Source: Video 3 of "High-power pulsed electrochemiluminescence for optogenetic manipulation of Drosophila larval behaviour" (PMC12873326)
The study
The authors build semi-transparent, liquid-based electrochemiluminescence devices (ECLDs) and test them as light sources for optogenetics in Drosophila larvae, filming each animal from below through the device.

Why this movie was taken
It is a trial with a control animal. The first or second instar larva carries 412-GAL4 driving the light-gated channel CsChrimson-mVenus in DnB interneurons, which trigger escape behaviours when activated. It was raised without all-trans-retinal (ATR-), the co-factor needed for functional CsChrimson. It sits in a water droplet (about 3 mm across) above an active ECLD pixel (2 × 2 mm), which appears as a square when lit. Greyscale view, inverted microscope, 2x objective, infrared illumination (peak 853 nm); no fluorescent reporter is being measured. Trials lasted 25 s, alternating 4 s light on and 6 s light off, recorded at 20 frames per second. No clock or scale bar is described. Companion trials use ATR-fed larvae on and off the pixel.

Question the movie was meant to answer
How does a larva raised without ATR move and hold its body when the pixel beneath it is on, compared with when it is off?

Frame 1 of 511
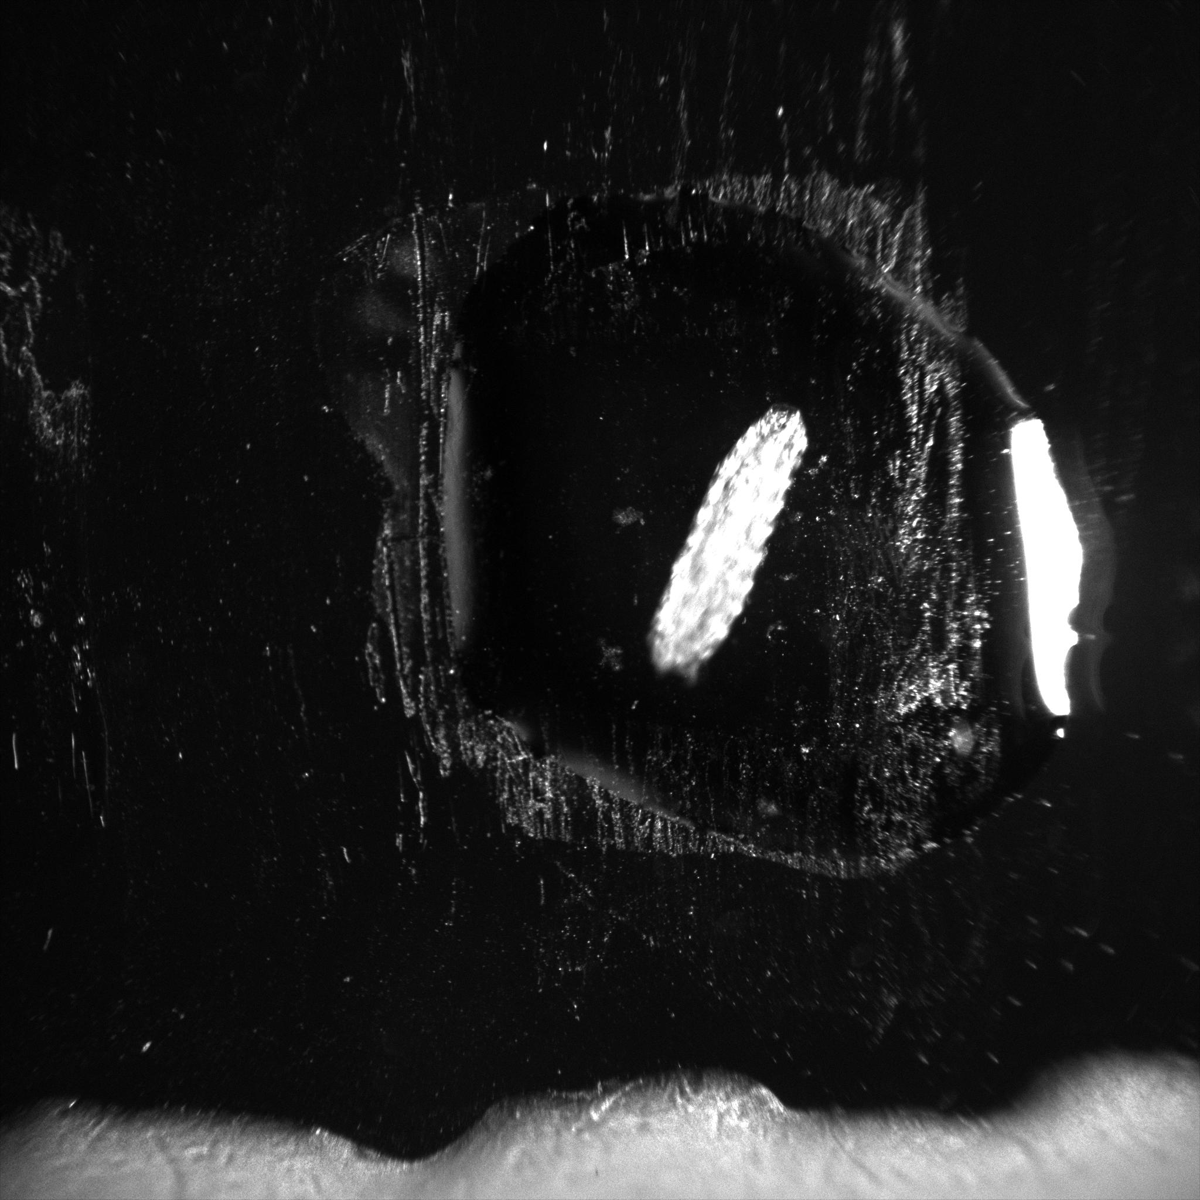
The animal is a young Drosophila larva, a segmented tube of muscle held stiff by body fluid, lying extended and nearly straight in its droplet with no C-shaped bend. No lit square is visible beneath it, so this posture serves as a light-off baseline, though one frame cannot tell rest from a pause between strokes. The infrared light it scatters outlines the body and the repeating texture of the body wall; neurons are not resolved, so behaviour is the only readout. The blunt lower end carries a small ragged projection and may be the tail, but head and tail are not yet certain.

From other work, larvae crawl by passing waves of segmental contraction along the body, driven by the ventral nerve cord. DnB interneurons there receive input from nociceptive and touch neurons, and their activation promotes C-shaped bending and, through downstream circuits, escape rolling; the 412-GAL4 line also labels some brain and other cord neurons (PMC5869015). Here these cells express CsChrimson, a cation channel that needs retinal to absorb light and open. Without dietary ATR, most channels should lack this chromophore, so light should barely depolarise DnB neurons.

The trial therefore asks whether the pixel alone, through native light sensing, heat or electrical effects, provokes bending or rolling. Ordinary movement in water, unlinked to the light, would argue against that.

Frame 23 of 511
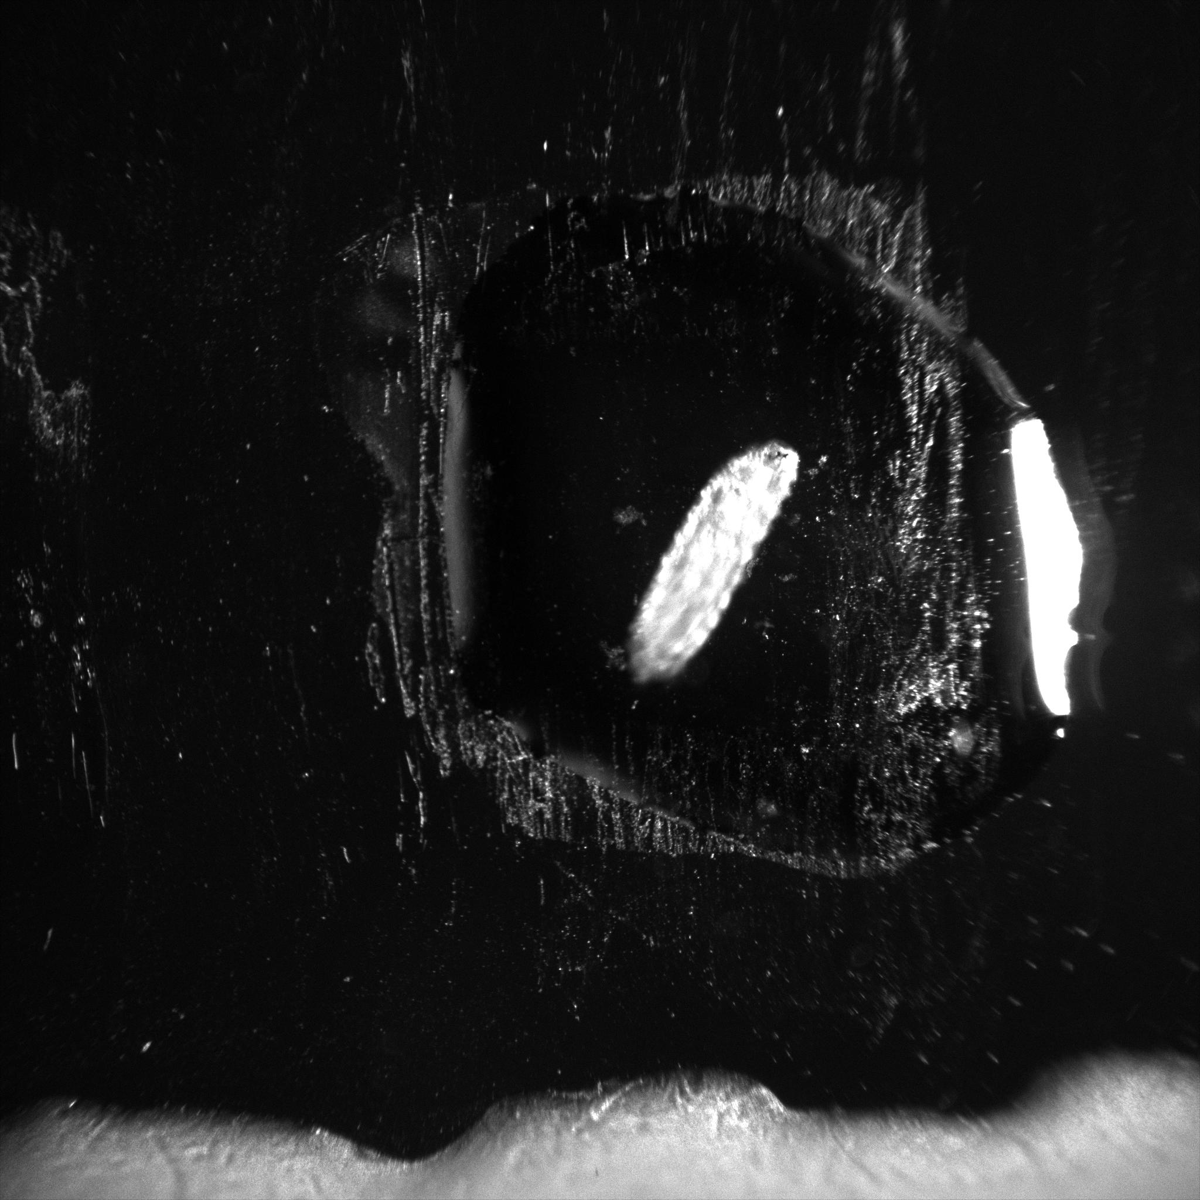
The larva is making spontaneous movements without escape posture, consistent with a motor system active but not driven into bending. First the whole body slides about 0.2 mm toward its ragged lower end, with the body-wall bumps on both flanks moving together, while it lengthens by some 6%. In the last 0.3 s the lower end pulls back by about 0.12 mm and the opposite end moves in slightly, so the animal becomes a tenth shorter than at its longest, and plumper. The shortening is spread mostly through the lower half of the body. Longitudinal body-wall muscles squeezing a fluid-filled body of nearly constant volume would probably do this, though tilting out of the focal plane, suggested by the softened body-wall texture, would also shorten its outline.

No contraction wave can be followed from segment to segment, so crawling is not established; a larva in water with little grip may simply drift as it contracts. Small dark marks at the upper tip could be mouth hooks, which would favour that end as the head, but this remains tentative.

No lit pixel is visible and no C-bend or roll appears, so this movement extends the apparent light-off baseline.

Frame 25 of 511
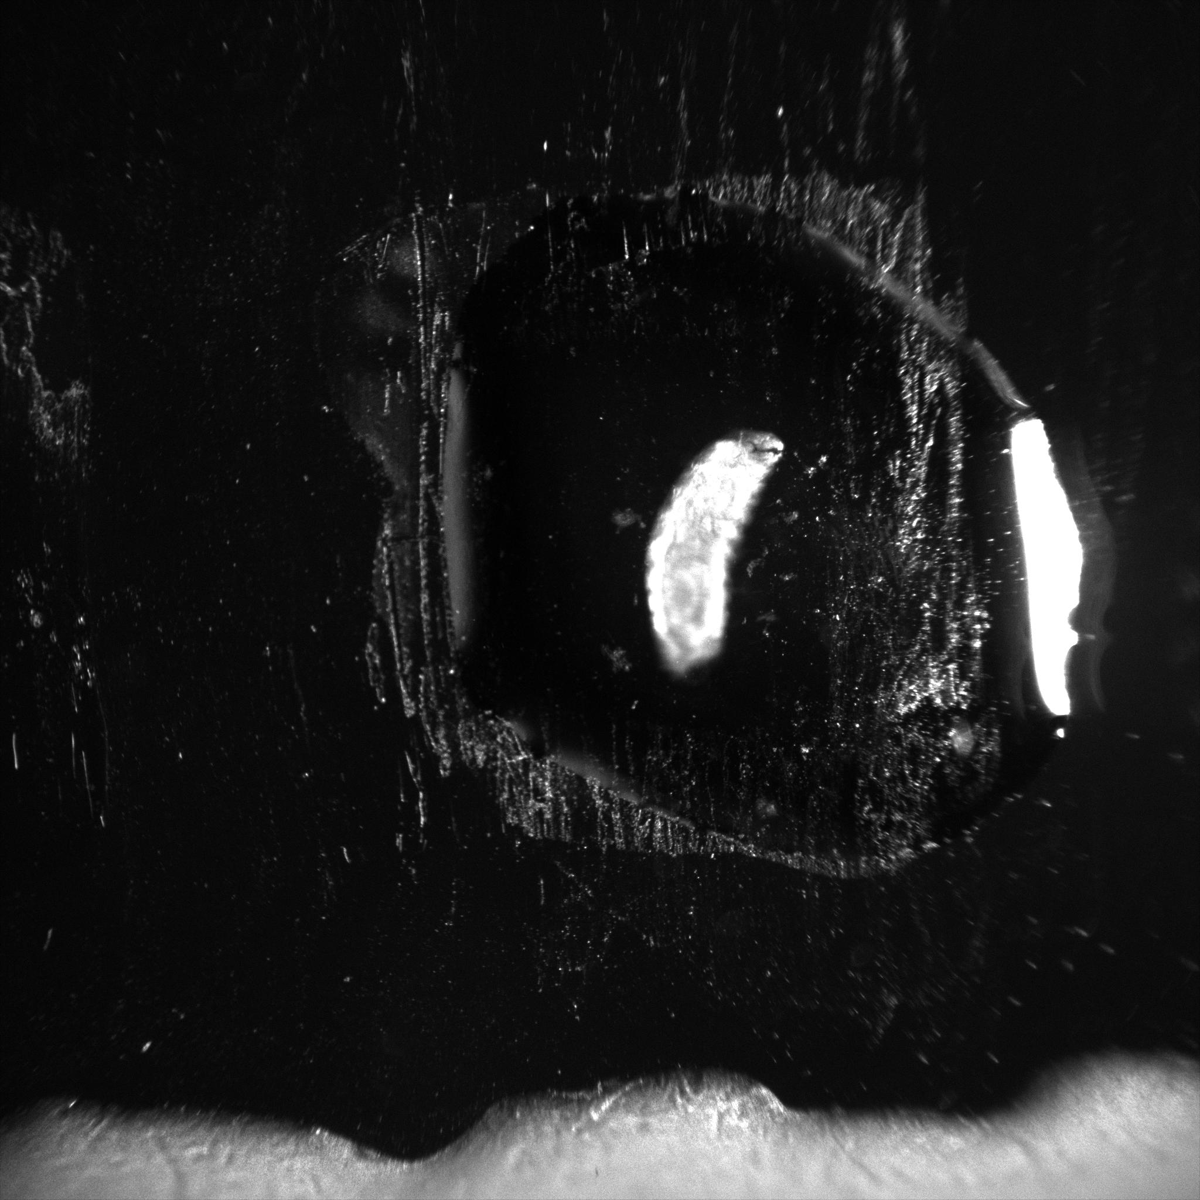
The larva swings from a nearly straight posture into a shallow C within about 0.1 s, probably because longitudinal muscles shorten along one flank while the other flank lengthens. The middle of the body bows outward as the lower end sweeps toward the concave side and the upper tip hooks the same way, with the curve clearly building across successive frames. Passive drift would move or turn the animal without curving it this way. The body-wall pattern also changes, so some twisting about the long axis is possible, but no complete roll is visible. The dark marks at the upper tip are now clearer and look more like mouth hooks, strengthening the case for that end as the head.

No lit square is visible, so this bend probably belongs to spontaneous larval bending in water rather than CsChrimson activation. The light-off baseline therefore includes curvature, and a C-shape alone cannot mark a light response; its timing, depth and persistence must be compared.

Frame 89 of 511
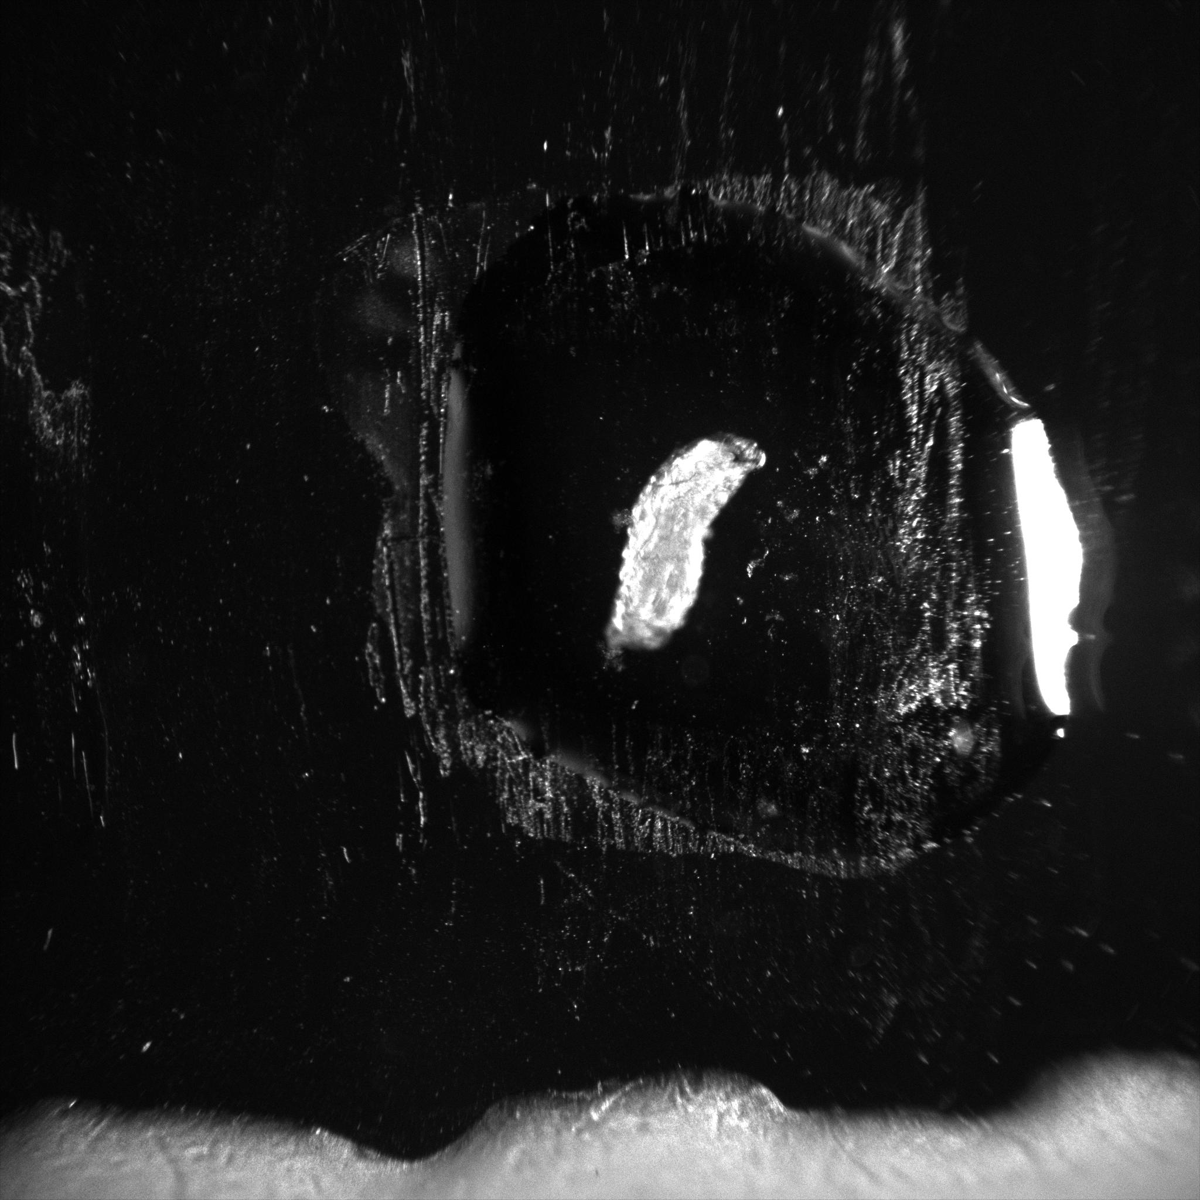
The larva alternates between side-to-side bending and extension, so its motor system is active without settling into a sustained escape posture. Over about 3.2 s the C seen earlier gives way to a sharper hook of the upper end, which then relaxes. The body next curves the opposite way and stretches nearly straight, reaching about a fifth longer than at its shortest, before shortening and hooking toward the original side again. Longitudinal muscles of the two flanks probably take turns dominating, and their relaxation lets the pressurised body lengthen again. The lower half leaves the C first and turns slightly the other way, about 0.8 s before the upper end follows.

After an initial shift, the lower end stays in a fairly small area while the upper end sweeps more widely. This resembles head casting, the exploratory head swings known from crawling larvae, and supports the upper end as the head.

The larva also rocks about its long axis. As the C forms, a dark line, probably a tracheal trunk, lies near the middle of the body, and it slides back toward the convex flank within about 0.8 s, so this is a partial turn and return, not a complete roll. With no lit square visible, these reversible bends are best read as light-off behaviour, broadening the baseline rather than indicating DnB activation.

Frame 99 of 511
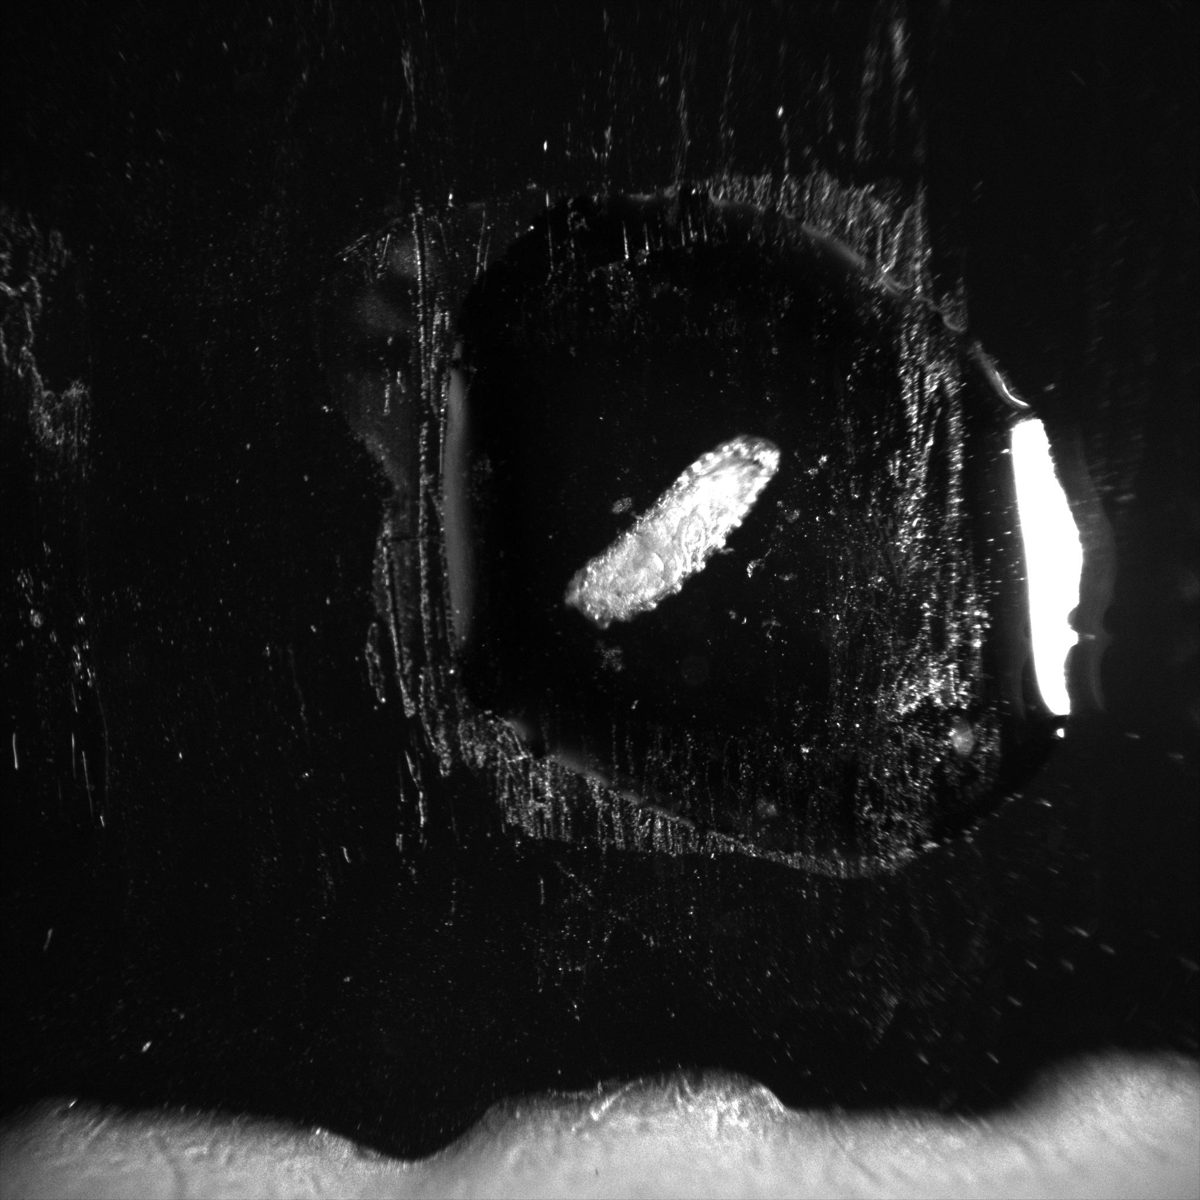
The larva releases its bend and straightens in a single quick stroke, probably because the longitudinal muscles on the concave flank relax while those opposite shorten, helped by the pressurised body springing back. Most of the change takes about 0.25 s. The lower end sweeps outward by about 0.25 mm, away from the old concave side, while the upper tip moves less, and the animal then only lengthens slightly. Body length otherwise changes little, so this is unbending and pivoting rather than a crawling stroke. The earlier sweeps were larger at the upper end, so either end can swing. The mouth hooks may have steadied the upper tip, but no grip can be seen.

The lower end moves off a fixed speck of debris it had been touching. Its own ragged outline goes with it, so the small projections there belong to the animal. They fit a larval tail, and the dark marks at the upper tip still favour a head there.

At about 4.9 s no lit square is visible, so this rapid straightening also belongs to the apparent light-off baseline.

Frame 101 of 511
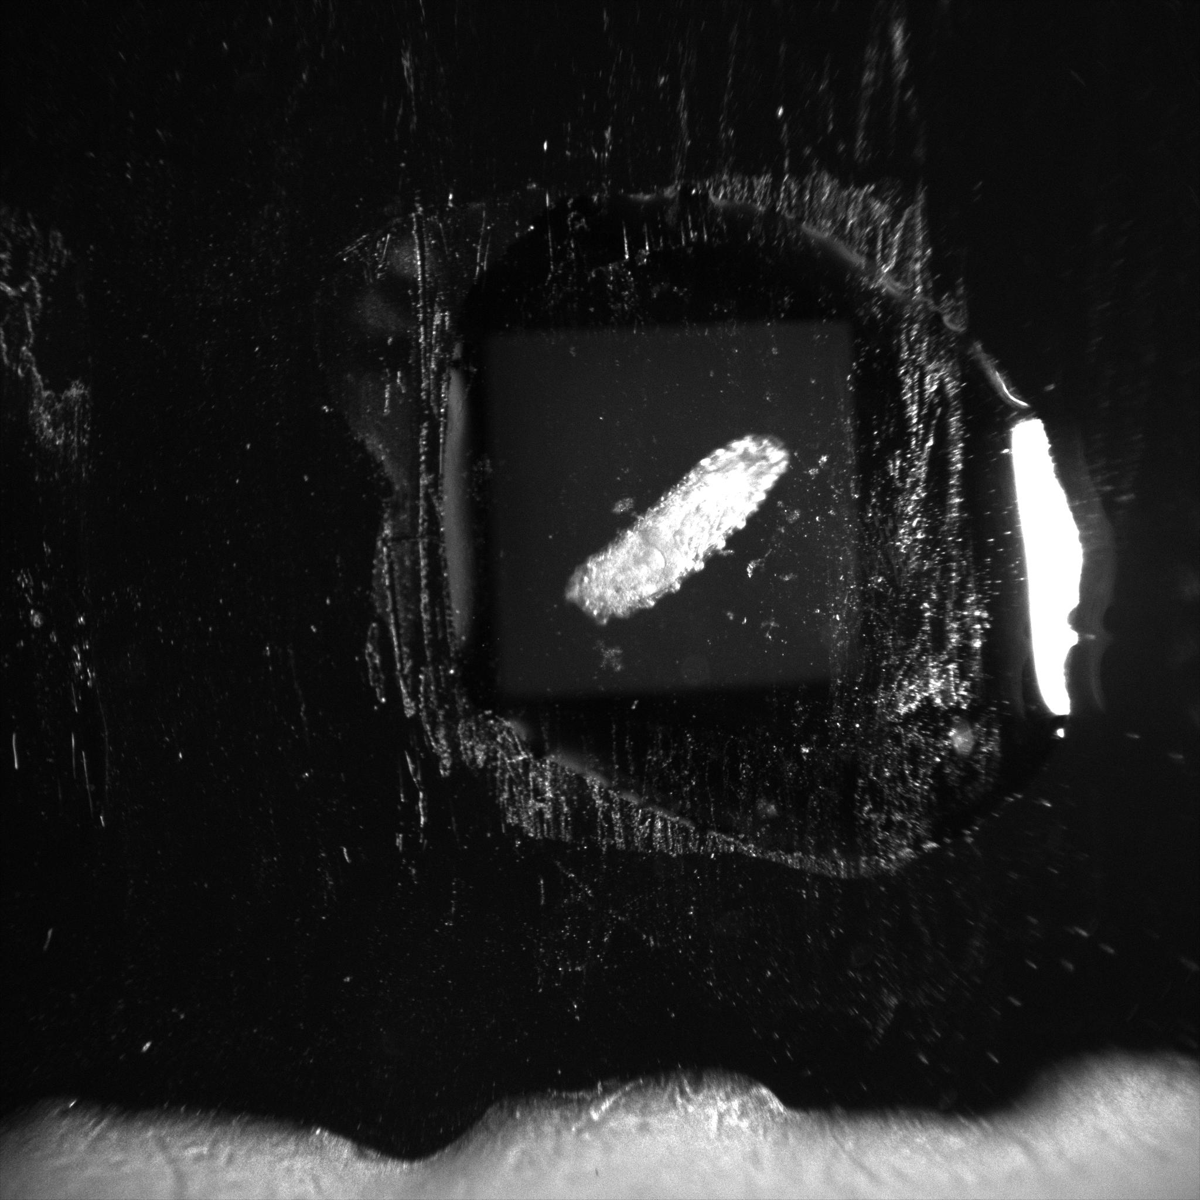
The larva receives its first light pulse at about 5.0 s while lying almost straight, with its whole body over the pixel. The lit square appears abruptly in the latest frame, supporting the earlier reading of light-off behaviour. The animal shows no C-bend or roll at this onset. Its upper end reaches outward slightly while the lower end stays in place, lengthening the body by about 3%. This small extension had already begun in the frame before the square appeared, so it probably continues the relaxation after the last bend rather than answering the light.

One lit frame covers at most about 50 ms, probably too little for DnB activity to pass through motor circuits and visibly bend the body. The lack of response therefore does not yet test the ATR- control; the rest of the pulse will. The body looks brighter partly because pixel light adds to the infrared signal. Against the 2 mm pixel, the larva is roughly 1.4 to 1.5 mm long.

